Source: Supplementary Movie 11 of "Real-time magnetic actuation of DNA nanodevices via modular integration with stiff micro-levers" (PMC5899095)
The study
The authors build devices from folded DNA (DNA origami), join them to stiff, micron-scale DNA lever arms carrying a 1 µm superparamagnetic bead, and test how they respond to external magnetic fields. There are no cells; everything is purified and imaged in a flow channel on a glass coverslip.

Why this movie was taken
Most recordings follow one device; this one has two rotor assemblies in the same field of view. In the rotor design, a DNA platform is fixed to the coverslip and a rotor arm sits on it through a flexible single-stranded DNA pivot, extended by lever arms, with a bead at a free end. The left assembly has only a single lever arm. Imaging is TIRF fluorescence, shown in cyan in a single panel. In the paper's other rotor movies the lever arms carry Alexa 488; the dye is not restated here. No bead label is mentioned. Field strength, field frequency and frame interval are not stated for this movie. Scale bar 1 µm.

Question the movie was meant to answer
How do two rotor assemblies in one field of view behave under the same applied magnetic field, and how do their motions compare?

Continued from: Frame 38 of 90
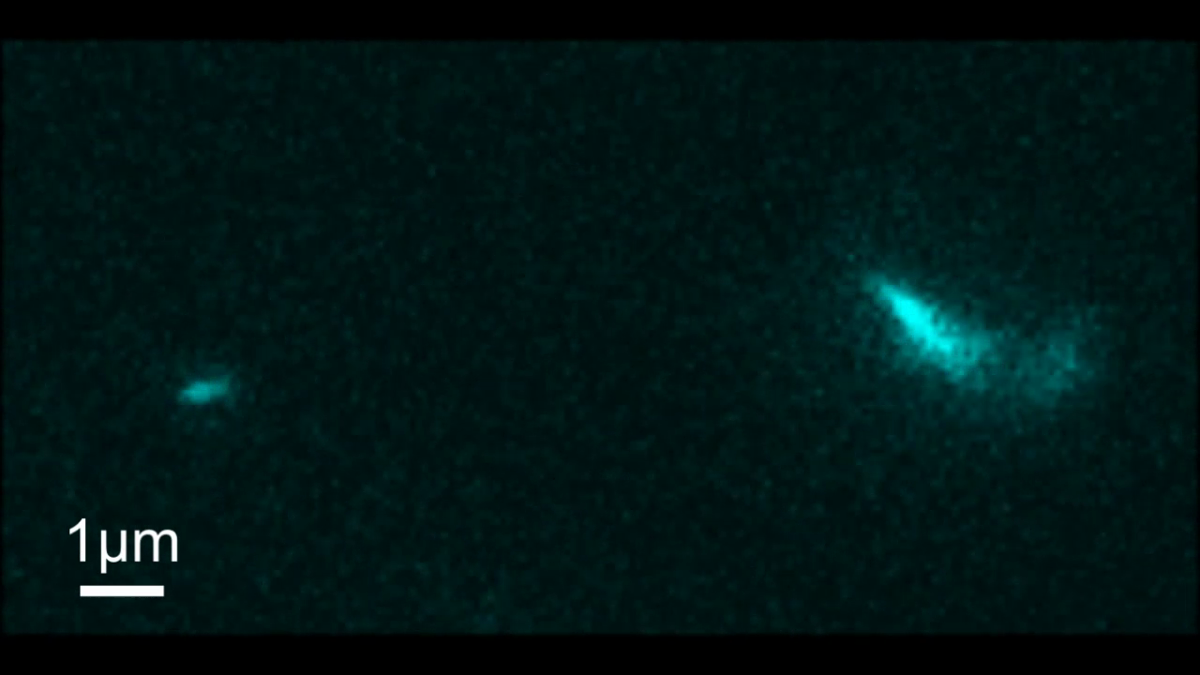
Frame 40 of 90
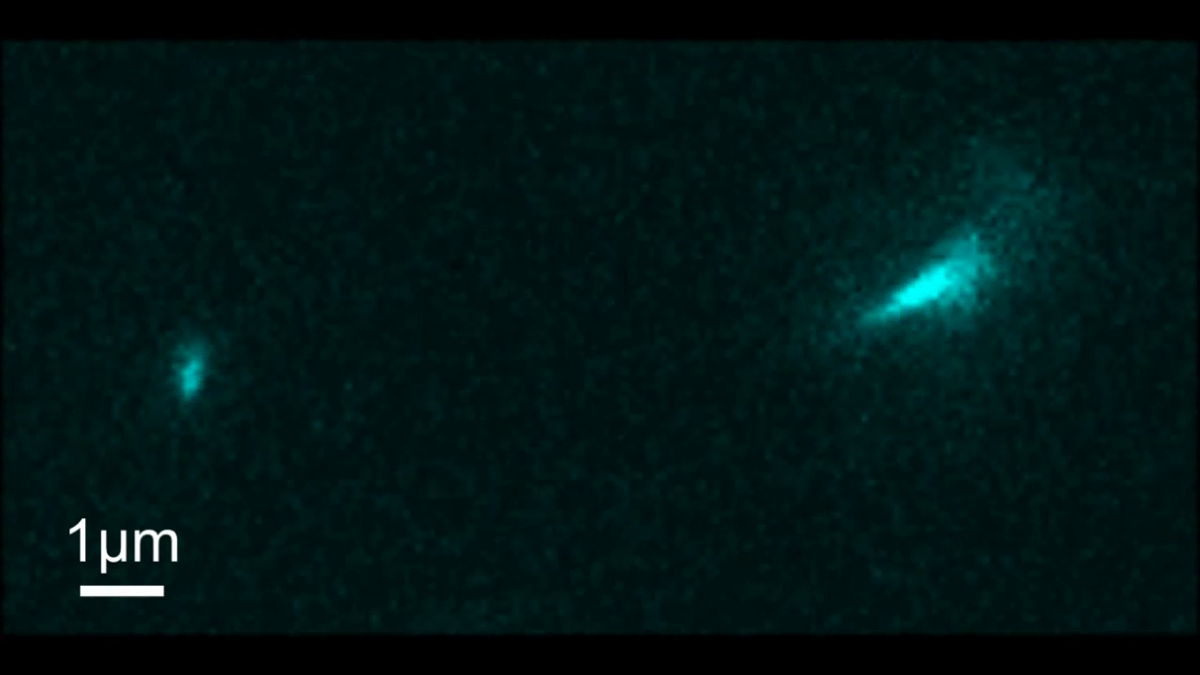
Both rotors carry on past three turns at an even pace, consistent with two beads still locked to one steadily rotating field. The right arm advances about 75° counterclockwise in two steps of nearly 40°, swinging from below the lateral heading to above it. The left arm covers about 65–70° around its anchored end and finishes nearly upright. Its lead stays around 50–55°, so neither bead shows slippage.

The right arm's narrow end moves the opposite way by a much smaller distance than its broad end, again placing the single-stranded pivot nearer the narrow end. The haze turns through about the same angle as the arm while staying roughly 2 µm from that pivot, as expected of a bead rigidly carried by the lever. It also dims and spreads as the arm leaves its starting heading, which supports a heading-dependent bead height or light scattering. The broad end frays on its trailing side, probably from motion during the exposure or wobble near the bead.

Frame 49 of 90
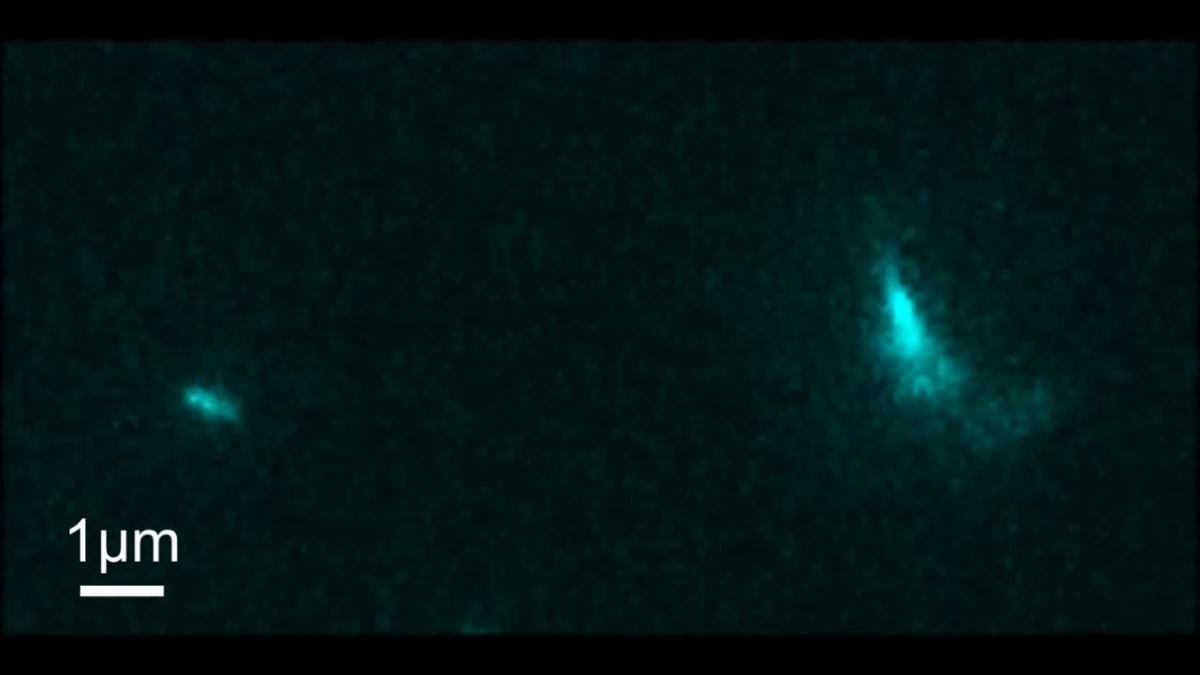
Both rotors make roughly another three-quarters of a turn counterclockwise, nearing four turns since the start and still apparently locked to one rotating field. The right arm advances about 265° and the left about 255°; the left's lead ranges over about 40–60°, showing no lasting slippage. Most frame-to-frame steps are 35–40°. Twice, six frames apart, both arms cover only about one step in two frames; such regular, simultaneous pauses point to repeated frames rather than friction.

The right arm's thin tail emerges clearly while the broad end swings through the far side, then shortens again. That end of the lever probably dips into the TIRF layer and lifts out, suggesting the arm rocks on its flexible pivot as it turns. When longest, the tail trails slightly, fitting drag on a flexible lever, though a kinked joint remains possible. The haze again weakens on the far side and strengthens toward the starting heading, supporting a repeatable dependence on heading, through bead height or light scattering.

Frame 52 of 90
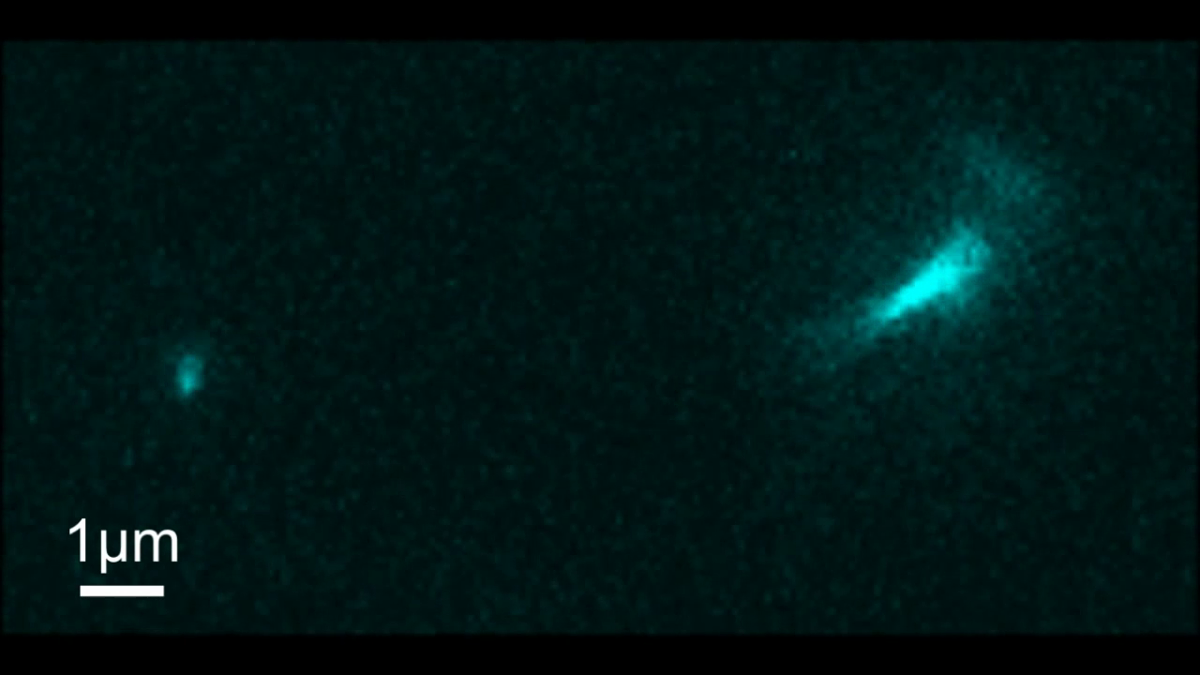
Both rotors pass four full turns and keep going counterclockwise, with no sign that either single-stranded pivot is winding up. The right arm advances about 105° in three even steps of roughly 35°, swinging from pointing steeply down through lateral to obliquely up. The left arm covers a similar angle about its anchored end, less evenly. Its lead, already low at about 45°, dips to about 30–35° as the right arm passes lateral, then returns to about 50° in one larger step. This is the deepest dip so far and resembles its earlier brief slowing, so friction or lag remains possible, but the short signal, shorter still at the end, makes a tilt error just as likely.

The right arm bows forward toward its haze, fans out behind its broad end, then straightens with a faint trailing tail. These changes fit flexing, wobble or sweep during the exposure better than a fixed kink. The haze stays bright through all three steps, shifting from a compact patch to a broader one, so it still fits a haze that is strong on this side of the orbit and weak on the far side.

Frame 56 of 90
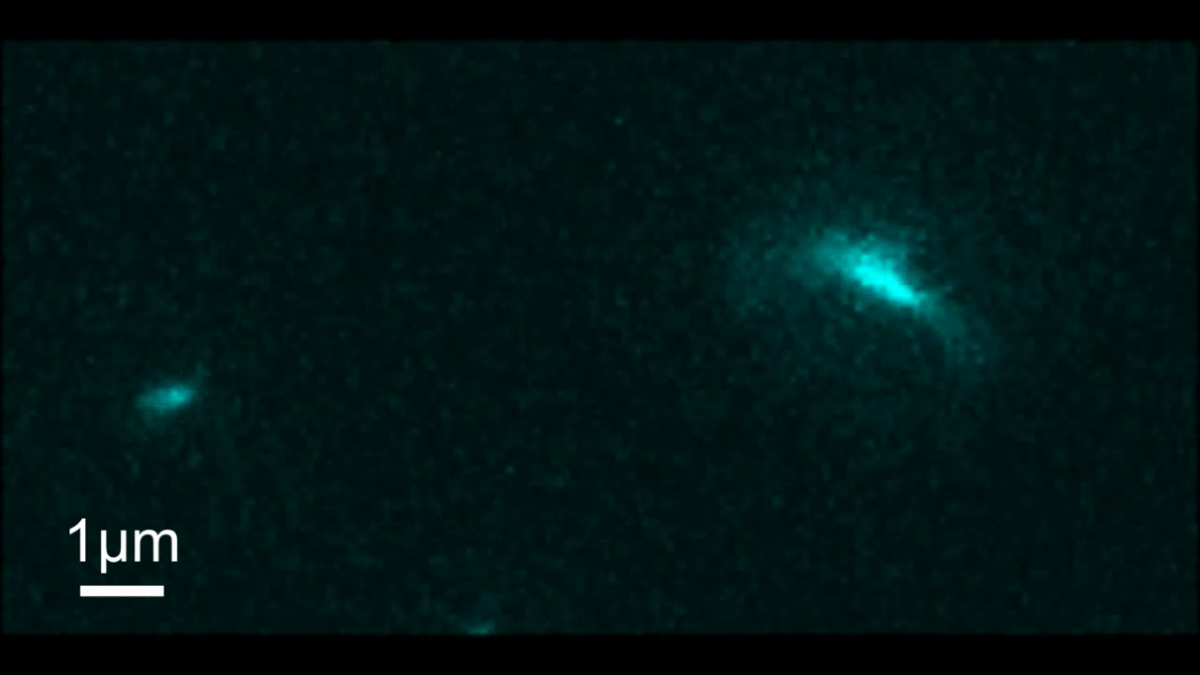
Both rotors stay locked to the shared field and reach about four and a half turns, still counterclockwise. The right arm advances roughly 110° in three steps of about 35-40°, from obliquely up through upright to the far side. The left arm covers about 115°, and its lead recovers to about 60° before easing to about 50°, so the recent dip was transient or a tilt error rather than slippage. One pause shared by both arms, matching even in noise, is again probably a repeated frame.

The left arm's signal lengthens again as its free end swings around the anchored end, suggesting that its lever tilts back into the TIRF layer.

The right arm's tail briefly forks into one strand along the lever and one trailing, then becomes a single backward curve. A tail moving or fluctuating between two positions during the exposure could do this, as could loosely bundled or frayed levers. The haze still leads but fades toward the far side.

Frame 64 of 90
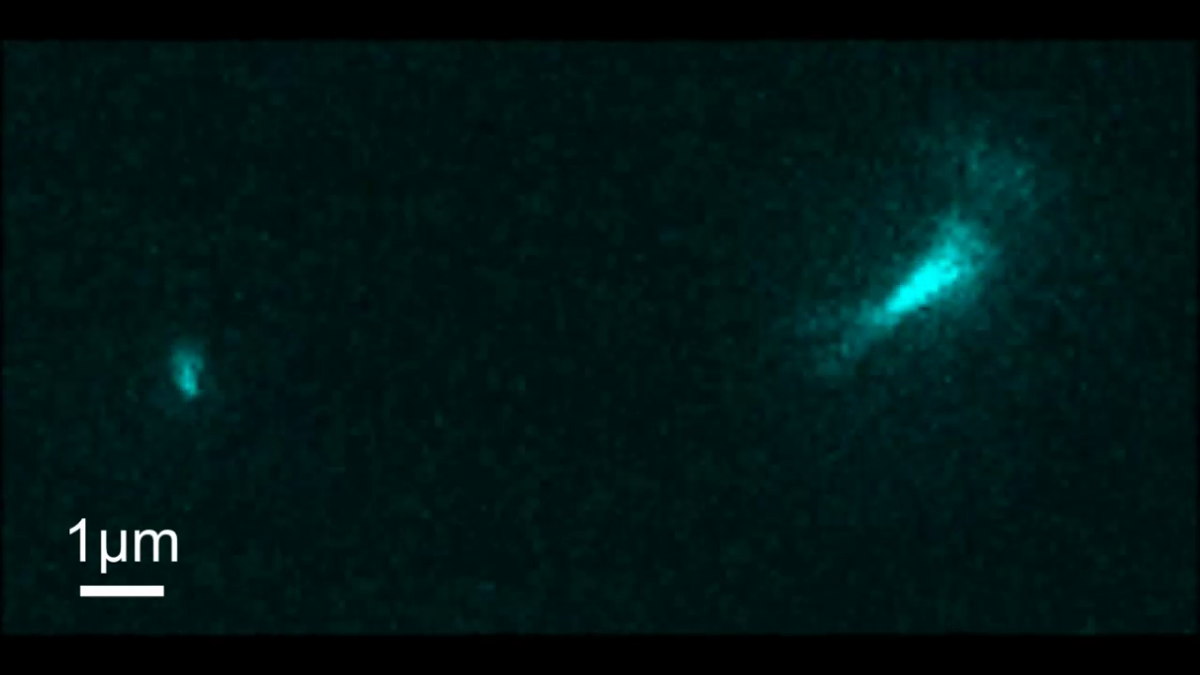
Both rotors pass five full turns and continue counterclockwise at an unchanged pace, so neither single-stranded pivot yet builds a visible opposing torque. The right arm advances roughly 250° and the left about 260°. The left's lead stays around 45–60°, within its usual range; both beads still appear locked to the shared field. Around the downward position both cover only about one step in two frames, again a repeated frame.

As the right arm returns to its starting heading, its trailing tail, body and leading haze form one continuous C. The bright haze has appeared at this heading on every turn, so its brightness repeats with heading. The trailing tail has not: on the first three turns it ran nearly in line with the arm here. The bend of the tail therefore seems to vary from turn to turn, as a loose joint, a lever rocking on its pivot or chance fluctuation would allow. The tail then splits again, at a different heading from last time. That makes frayed or loosely bundled levers somewhat more plausible, though motion during the exposure could still double it.

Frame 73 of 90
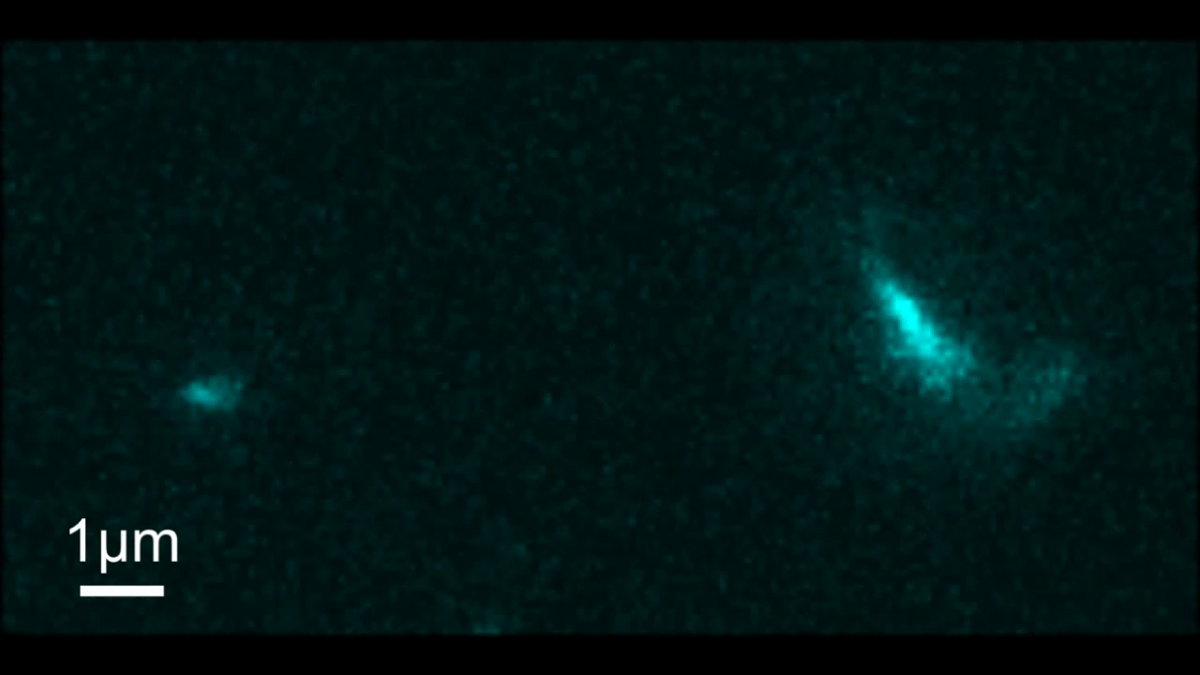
Both rotors complete about six full turns since the start, still counterclockwise, so each single-stranded pivot continues to swivel without visibly winding up. The right arm advances about 265° and the left about 260°. The left's lead stays near 45–65°, so both beads still appear locked to the shared field, with no lasting slippage in either design. Twice, again six frames apart, both arms cover only about one step (35–45°) in two frames. Such regular pauses fit repeated frames, not friction.

The right arm returns almost to its starting heading, and there the distinct leading haze reappears, after it had been faint on the far side. This strengthens the case that bead height or light scattering, rather than the arm's bending, repeats with heading, because the haze keeps nearly the same angle ahead of the arm all the way round.

The forked tail merges within one step, which weakens the idea of permanently frayed levers. It then mostly trails but briefly straightens as the arm points obliquely down, favouring a flexible or rocking lever under drag over a fixed kink, although tilt could mimic this.

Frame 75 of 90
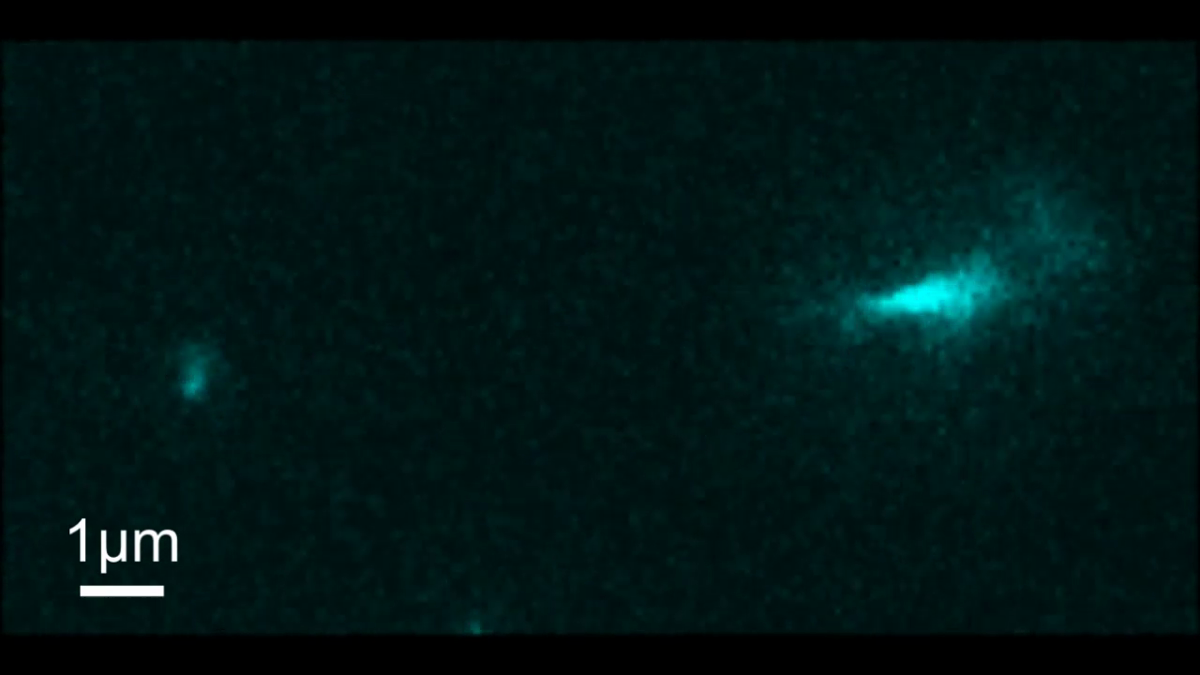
Both rotors keep turning counterclockwise past six turns, still apparently locked to the shared field, and neither pivot shows resistance. The right arm advances about 65° in two steps, swinging from obliquely down through lateral to slightly above it. The left arm covers about 75–80° around its anchored end, but less evenly: a small step of about 20°, then one of about 55°. Its lead falls from about 50° to about 40°, then rises to 60–65°. A brief lag followed by catch-up is possible, but so short a signal makes a tilt error just as likely, and no slippage persists.

The right arm's forward bow relaxes as it passes lateral, while the haze ahead of its broad end stays about as bright and becomes more spread out. Its strength on this side of the orbit again fits a bead height or scattering pattern that repeats with heading. The broad end again flares on its trailing side, probably from motion during the exposure or wobble near the bead.

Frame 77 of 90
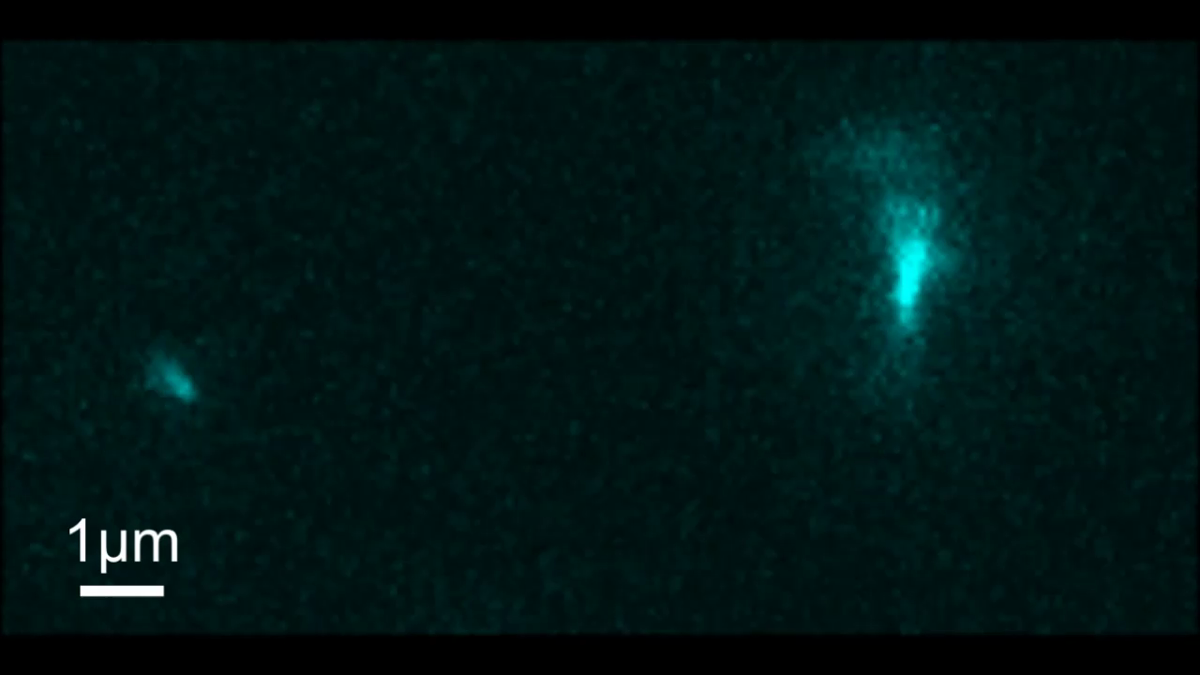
Both rotors keep turning counterclockwise without a pause, still apparently driven by one rotating field, and neither single-stranded pivot recoils. The right arm advances about 75°, from just above lateral to nearly upright, in a larger step followed by a smaller one. The left arm covers only about 60–70° around its nearly stationary anchored end, in a smaller step followed by a larger one, so its lead falls from about 60–65° to about 40–45° and ends near 50°. That is back within its usual range, suggesting that the high starting value was a tilt error or a brief fluctuation, rather than that slippage has begun.

The left arm's free portion becomes easier to see by the end, probably because it tilts back toward the glass. The right arm's thin tail nearly disappears midway, then returns as a diffuse, slightly trailing streak, which fits a lever rocking on its flexible pivot under drag. The haze still leads the broad end but spreads sideways near upright, so bead height, light scattering or motion during the exposure could all contribute.

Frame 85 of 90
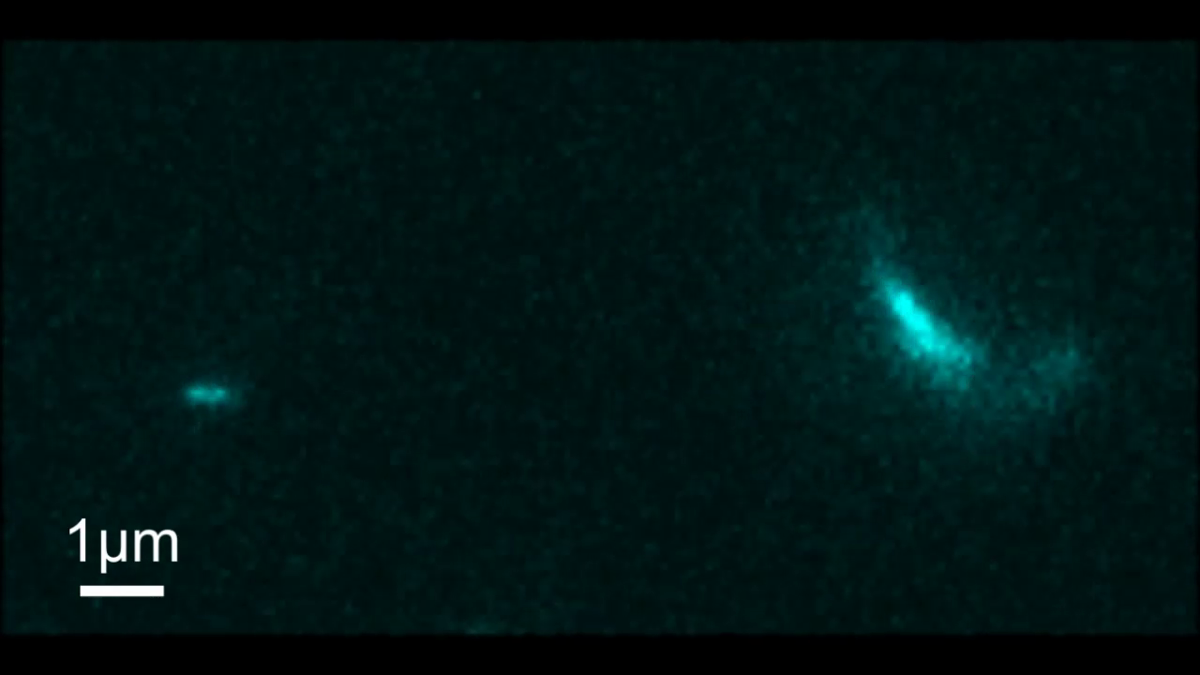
Both rotors complete about seven full turns since the start, still counterclockwise, with the two beads apparently locked to one steadily rotating field. The right arm advances about 225–230° and the left, around its nearly stationary anchored end, about 220–225°. The left's lead stays around 45–65°, so the previous easing did not develop into slippage. The latest turn took about 12 frames, matching the average over the whole movie, so neither single-stranded pivot has become visibly harder to turn. Mid-interval, both arms again make only about one step (roughly 40–50°) in two frames, because of a repeated frame.

The right arm's tail lengthens and bows backward on the far side, straightens one step later, then trails again. This favours a lever that flexes or rocks on its pivot under drag over a fixed kink. Back near its starting heading, the arm again forms a C with a distinct leading haze, as it did about one turn earlier. The haze has brightened at this heading on every turn, but the tail was nearly straight here during the first three, so only the haze, through bead height or scattering, clearly repeats with heading.

